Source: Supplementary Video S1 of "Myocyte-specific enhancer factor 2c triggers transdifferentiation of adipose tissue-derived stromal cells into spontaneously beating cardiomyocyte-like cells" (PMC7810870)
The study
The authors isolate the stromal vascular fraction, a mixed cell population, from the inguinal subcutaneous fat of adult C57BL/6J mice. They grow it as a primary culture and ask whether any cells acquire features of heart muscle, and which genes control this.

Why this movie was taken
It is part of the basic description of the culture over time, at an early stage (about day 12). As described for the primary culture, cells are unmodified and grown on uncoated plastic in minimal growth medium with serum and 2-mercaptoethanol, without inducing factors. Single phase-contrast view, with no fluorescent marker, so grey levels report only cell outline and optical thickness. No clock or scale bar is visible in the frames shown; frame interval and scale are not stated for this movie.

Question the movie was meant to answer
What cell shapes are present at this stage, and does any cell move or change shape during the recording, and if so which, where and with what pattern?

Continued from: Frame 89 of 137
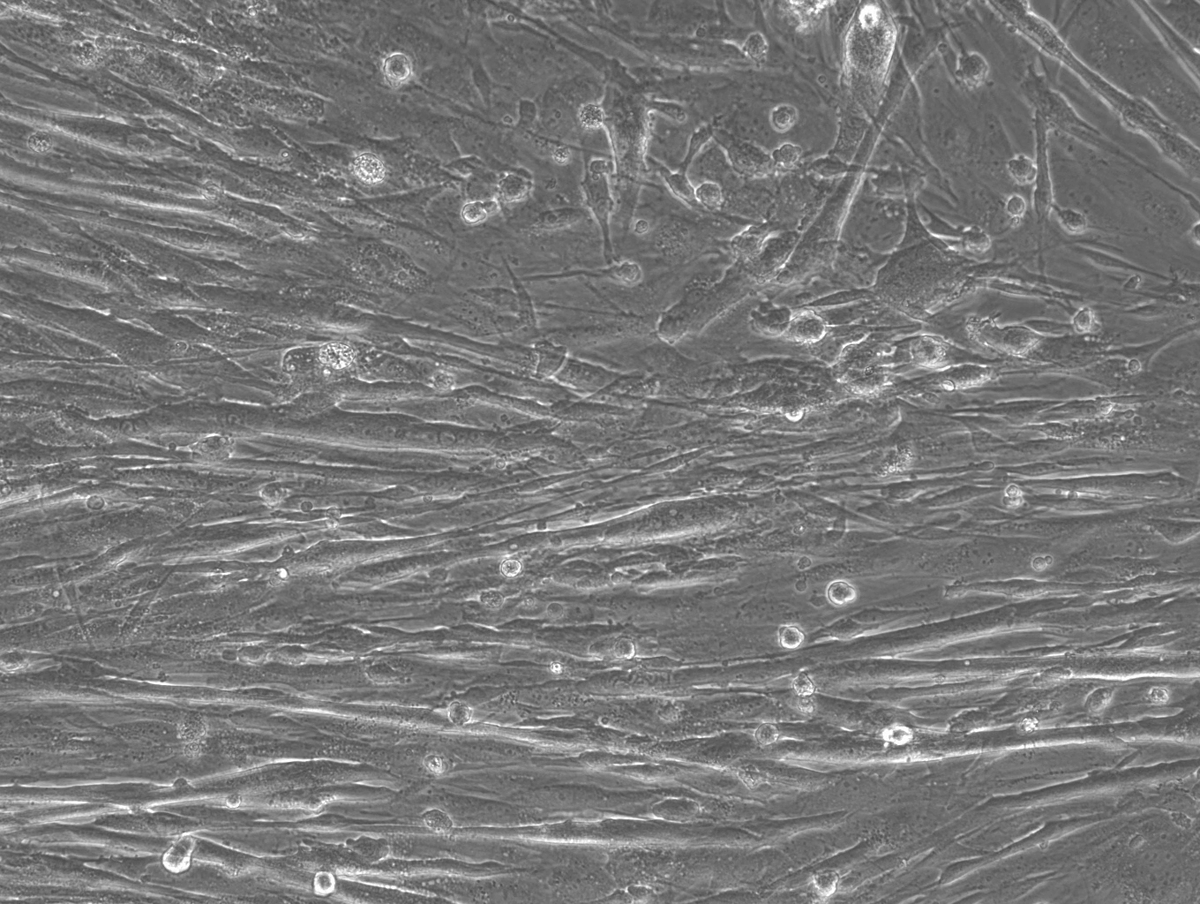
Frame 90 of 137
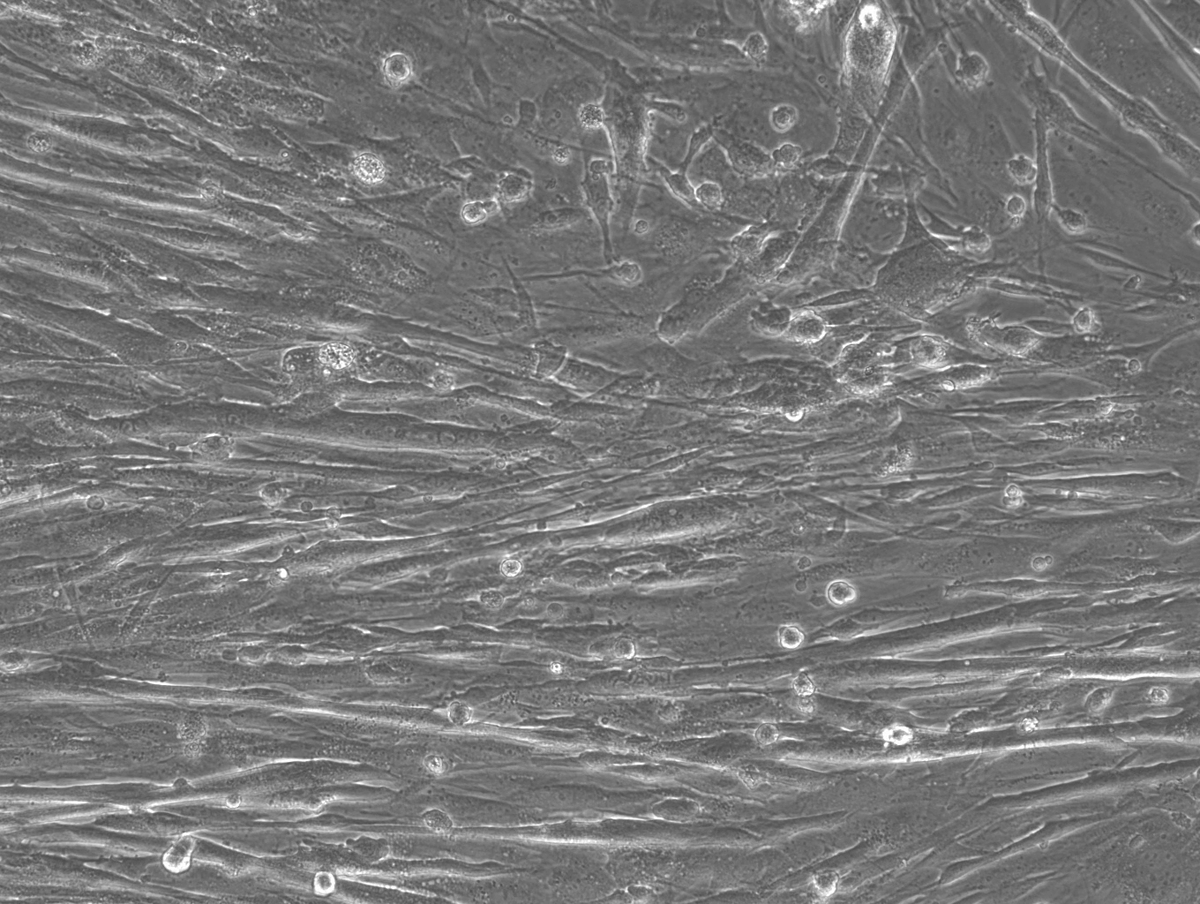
The bundle beside the small granular cell contracts strongly in this single step, reaching nearly its full displacement. Its spindle borders have not returned to their old lines: the lower border, formerly beaded and stepped, is now drawn out as a continuous edge in a new position, and the bright knot on the upper border has been carried along the bundle. Nearest the edge of the field the border moves several times farther than the granular cell does. Cells farther from the edge slide along the bundle toward it, so the centre of shortening probably lies near or beyond the visible field.

Neighbours are pulled too. The small granular cell and the dark spot both shift, spindles lower in the sheet slide with them, and even the larger granule-filled cells are tugged faintly. This fits actomyosin force passing through cell contacts and the shared matrix, although separate cells could also have been triggered together. The middle bundle is also partway into another shortening, but its small regular movement continues independently of the large event.

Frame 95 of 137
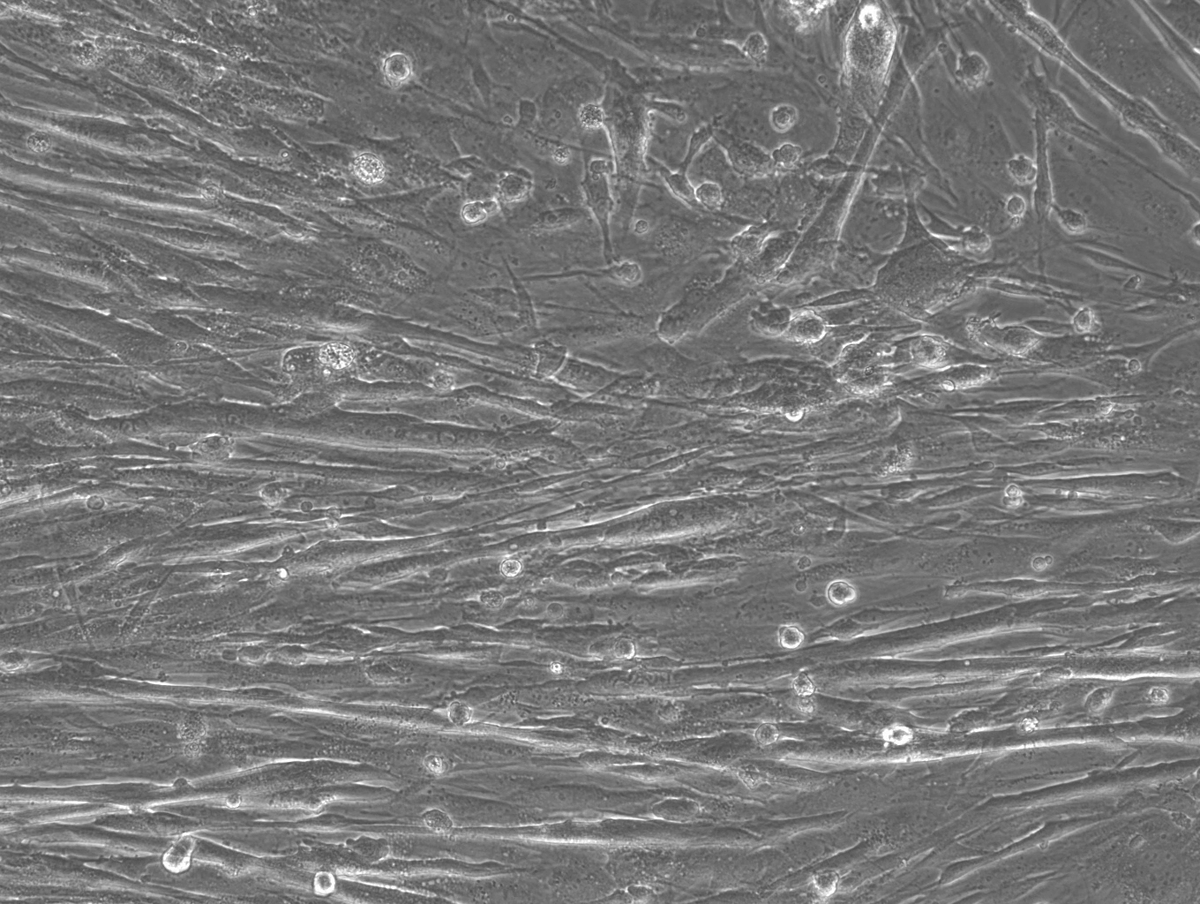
The bundle beside the small granular cell passes through full contraction and begins to relax. It is shortest in the frame after the last note, holds there for about two frames, and has now given back roughly a third of the movement. The lower border, smooth while drawn out, regains a break and a slight bend as the spindle slides back. The granular cell and the bright knot are still close to their farthest positions, so different parts of the bundle let go at different times. Slow, uneven release would follow as calcium falls, myosin detaches and stretched adhesions recoil; those steps are inferred.

Rise took about three frames, whereas the fall is still unfinished after four, so activation is faster than relaxation. That asymmetry, with a reversal along the same path, makes a contraction far likelier than crawling.

The middle bundle meanwhile completes one of its small beats and lengthens again, so its rhythm goes on through the large event. At the far lower corner, the slender spindle narrows slightly once more, with no visible mechanical link to either bundle.

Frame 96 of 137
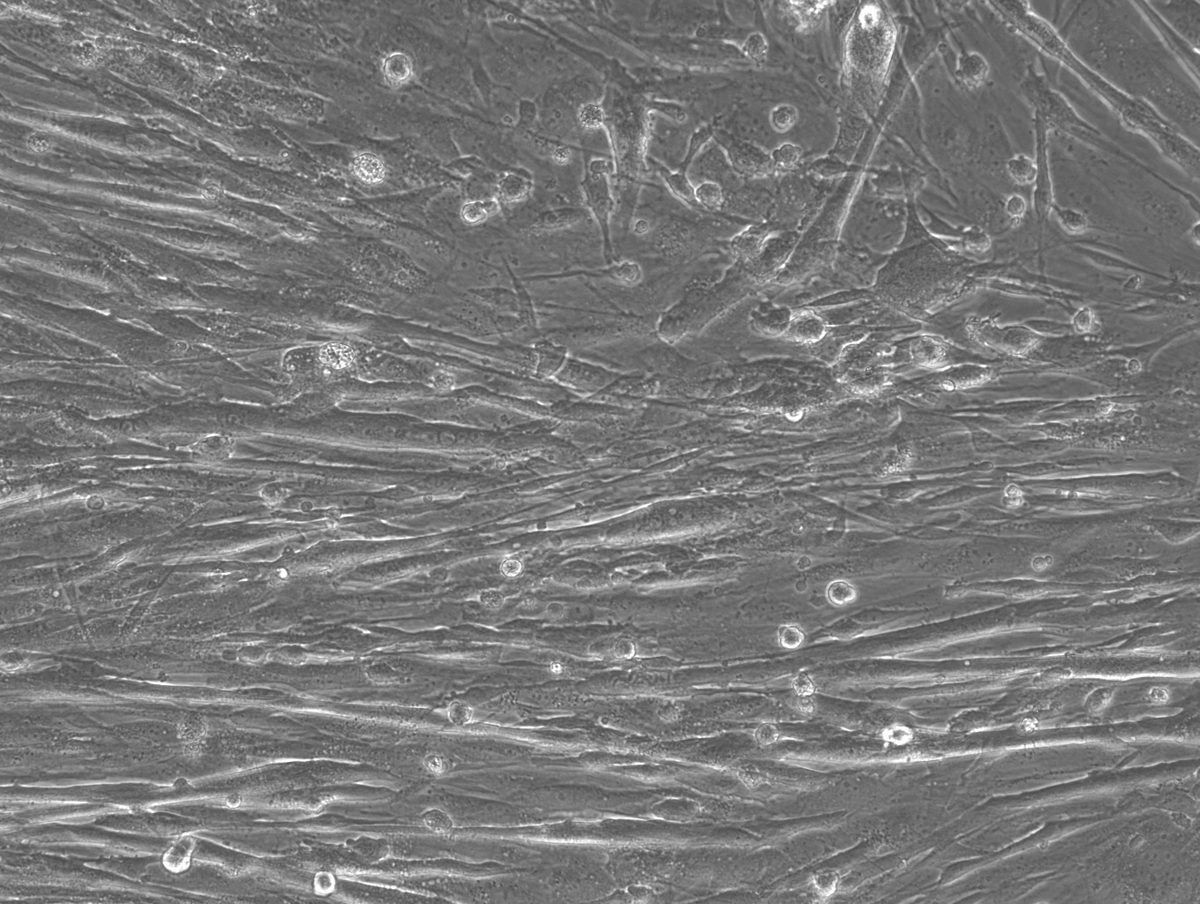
The bundle beside the small granular cell goes on relaxing: it has now recovered more than half of its displacement, and the border's break and small step reappear because the spindle is sliding back toward its resting place. The granular cell eases back with it, and the dark spot farther along the bundle returns as well. Movement of cell, border and spot in the same direction identifies this as the release phase of the contraction rather than new strain. Elastic recoil of adhesions and the cytoskeleton probably drives it once myosin disengages.

The lower spindles that were pulled along also slide back, in step with the margin bundle. This common timing fits mechanical coupling, but synchronous release by several active cells cannot be excluded without calcium imaging.

The bundle in the middle of the sheet does the opposite in this step, drawing itself short for its next beat. Two contractile groups in opposite phases show that they do not share one trigger beat for beat, though weaker influence between them remains possible.

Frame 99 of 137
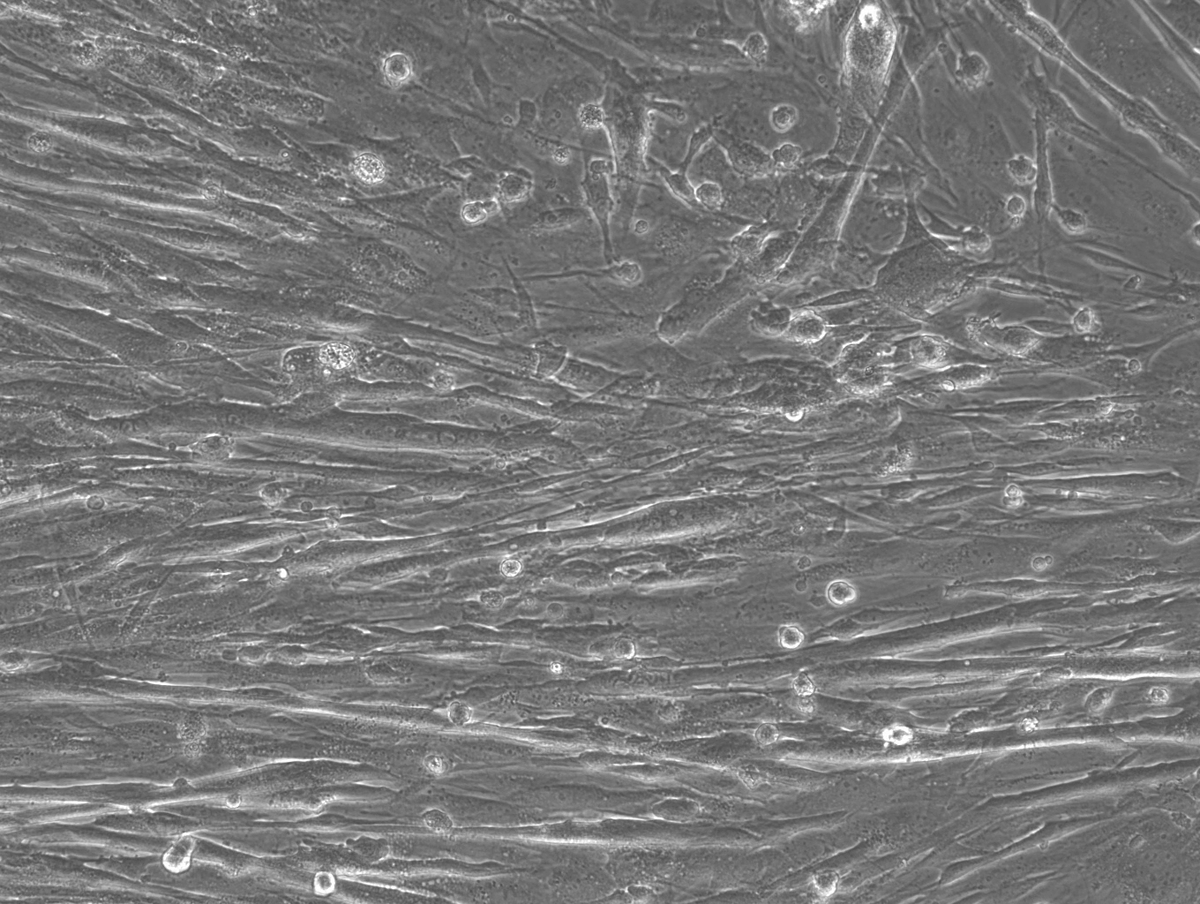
The bundle beside the small granular cell nearly completes its contraction-relaxation cycle over these three frames. Most of the remaining displacement is lost, the granular cell slides back almost to its former place, and the lower border breaks again into the short beaded segments and step it had before it was pulled smooth. The bright knot on the upper border also reappears and moves back, but lags behind the rest. A border that recovers its own fine pattern has been stretched and released rather than rebuilt, so ruffling or remodelling is an unlikely explanation.

Relaxation slows as it nears the end. The fast part probably reflects myosin letting go, and the slower remainder the viscoelastic return of cytoskeleton and adhesions, though residual calcium could leave a little active tension.

The middle bundle lengthens again after its beat and is at rest in this frame. The larger granule-filled cells and quiet spindles settle at their former positions, and no cell crawls.

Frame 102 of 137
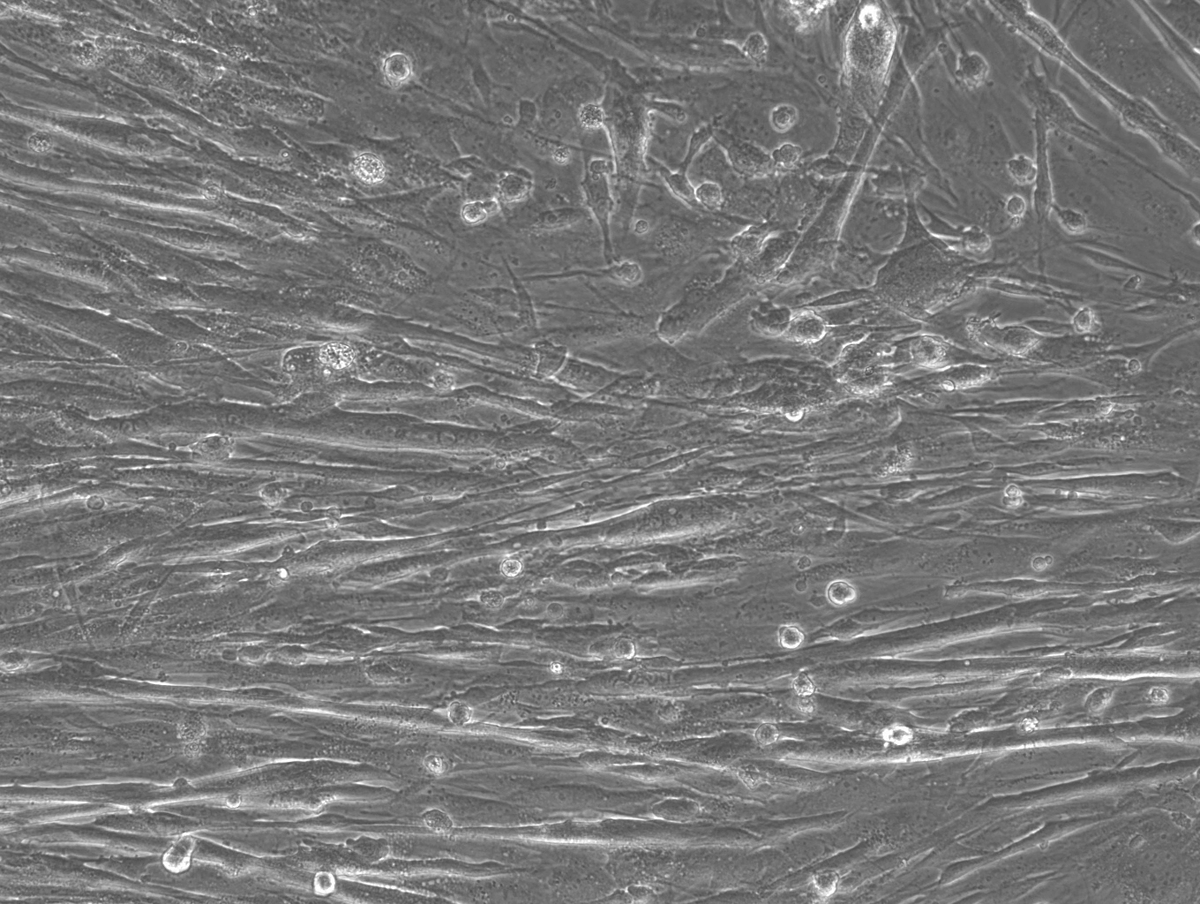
The bundle beside the small granular cell is in the slow tail of its relaxation. Its border keeps the beaded segments and step of the resting state, and the granular cell and bright knot creep the last small distance back. This late creep is slower than the release before it, as expected when stretched cytoskeleton and adhesions recoil through a viscous cell layer; a trace of active tension would look similar. The bundle has therefore completed one large contraction and has not fired again.

The middle bundle does contract in this interval: its ends draw toward the broad spindle and it is fully shortened in this frame. It has kept beating at nearly its former pace and size through the neighbouring event, so it probably has its own trigger and was little affected by the extra stretch.

The other spindles keep their length and spacing, and the rounded cells among them do not shift, except for those riding the beating bundle. No crawling is visible, though the real duration is unknown.

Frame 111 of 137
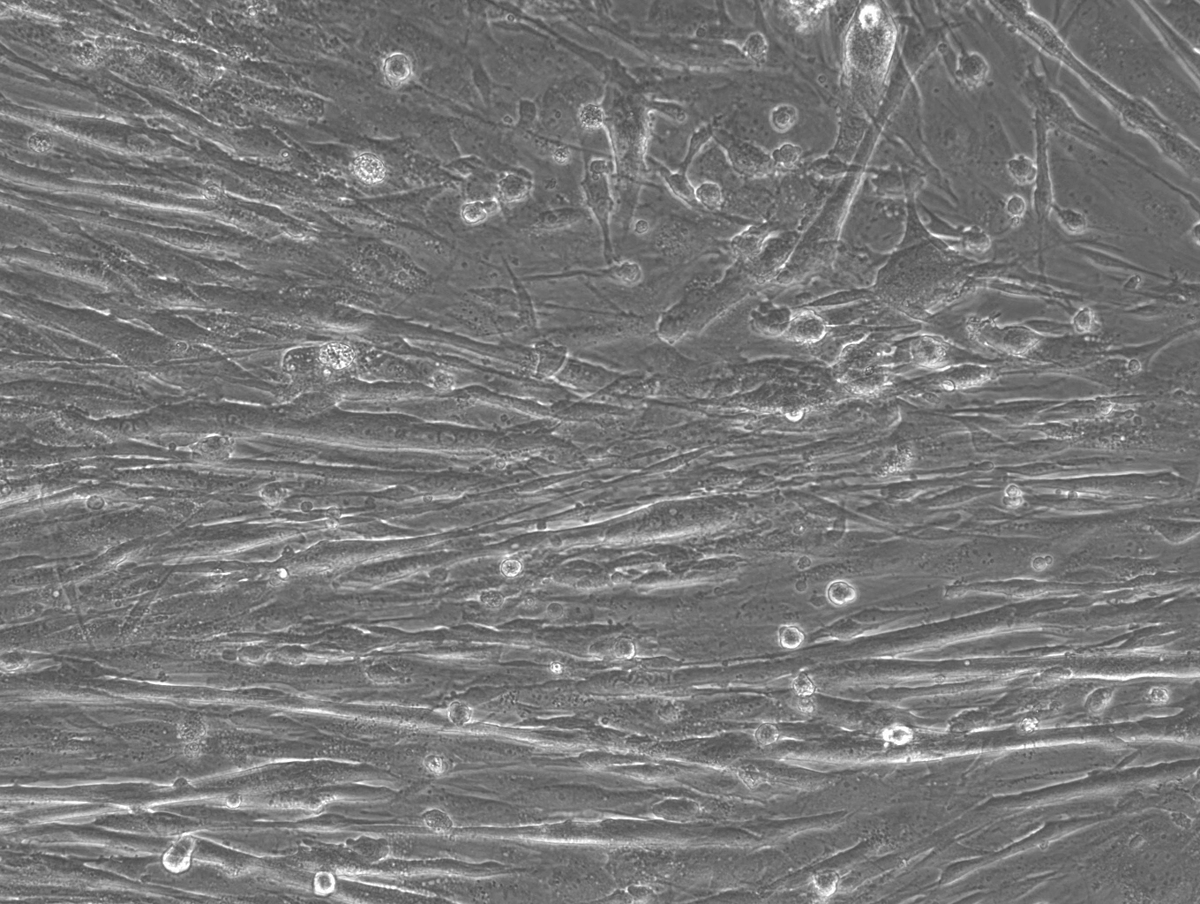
The middle bundle keeps beating, shortening once near the middle of this interval, relaxing, and starting to draw in again by this frame. The bundle beside the small granular cell does not fire again: its cell, granules, knot and dark spot are within a trace of their resting places, and the last residue of its earlier displacement is fading. Its beaded border is the resting pattern rather than a sign of strain.

The contrast is informative. The two bundles share medium, temperature and substrate, yet one cycles every few frames with small excursions and the other gave one large, longer contraction followed by rest. Different excitability, calcium storage or degree of maturation could explain this; phase contrast cannot choose.

At the far lower corner the slender spindle eases outward and then narrows again slightly. The thin structures crossing the upper spindle bundle keep their spacing, and the slender process joined to a rounded cell in the looser patch keeps its length. With real time unknown, slow migration remains untested.

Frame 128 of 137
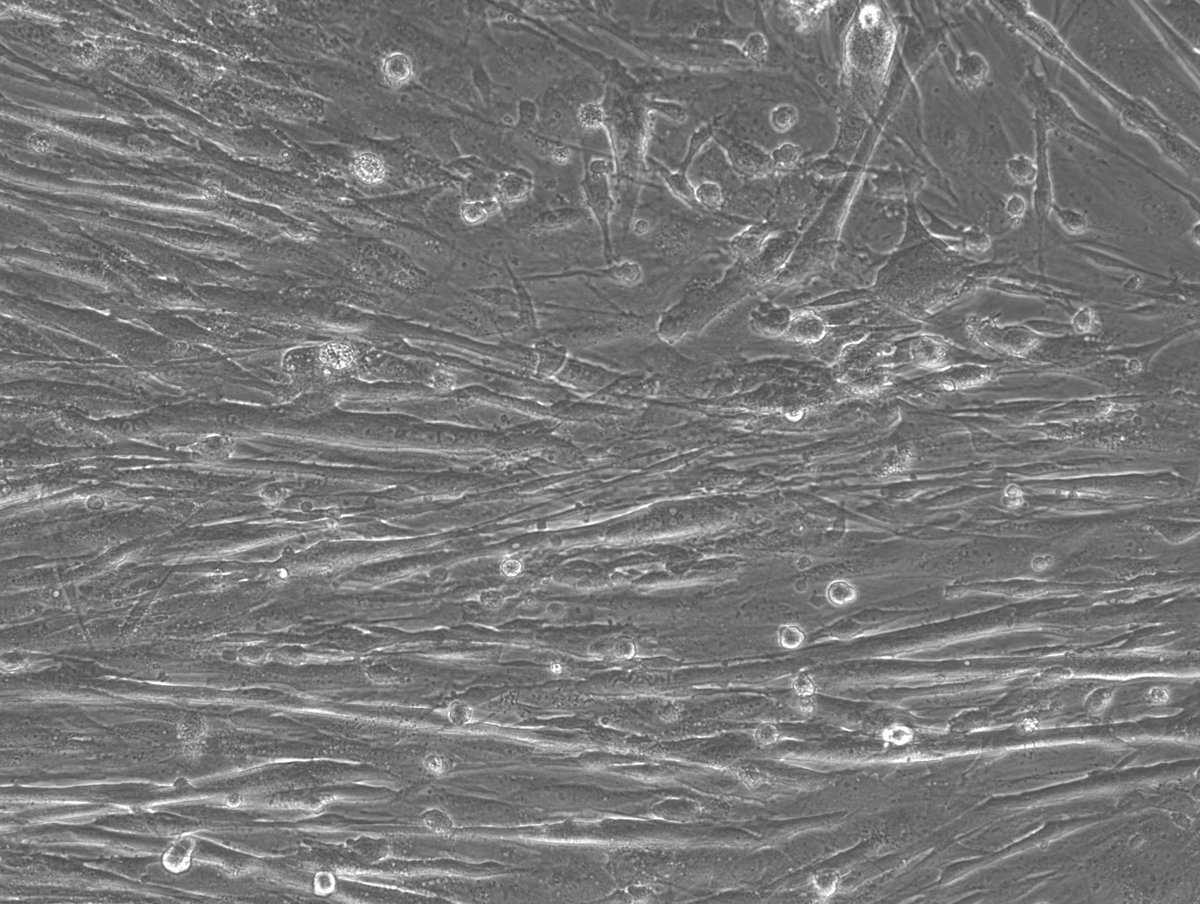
The middle bundle beats four more times across these seventeen frames, at slightly less even intervals than before, between four and six frames. The looser timing may be biological, since spontaneously active young muscle-like cells often vary, but uneven spacing of the recorded frames could also produce it. Its excursion is unchanged, and the ends still draw toward the broad spindle and recover along the same lines.

The bundle beside the small granular cell stays silent. Its granular cell, broken lower border and bright knot are at their resting places, so the earlier pull left no lasting deformation. At the far lower corner the slender spindle narrows once more in a single step and then eases back over about ten frames, a small, repeated pattern of fast onset and slow release. The lower-margin bundle continues to slacken.

In the looser patch the blunt-ended broad cell keeps its edge, and the slender process still meets its rounded cell at the same point. Most cells remain still, held by adhesions and balanced tension, while a few contract on separate schedules.

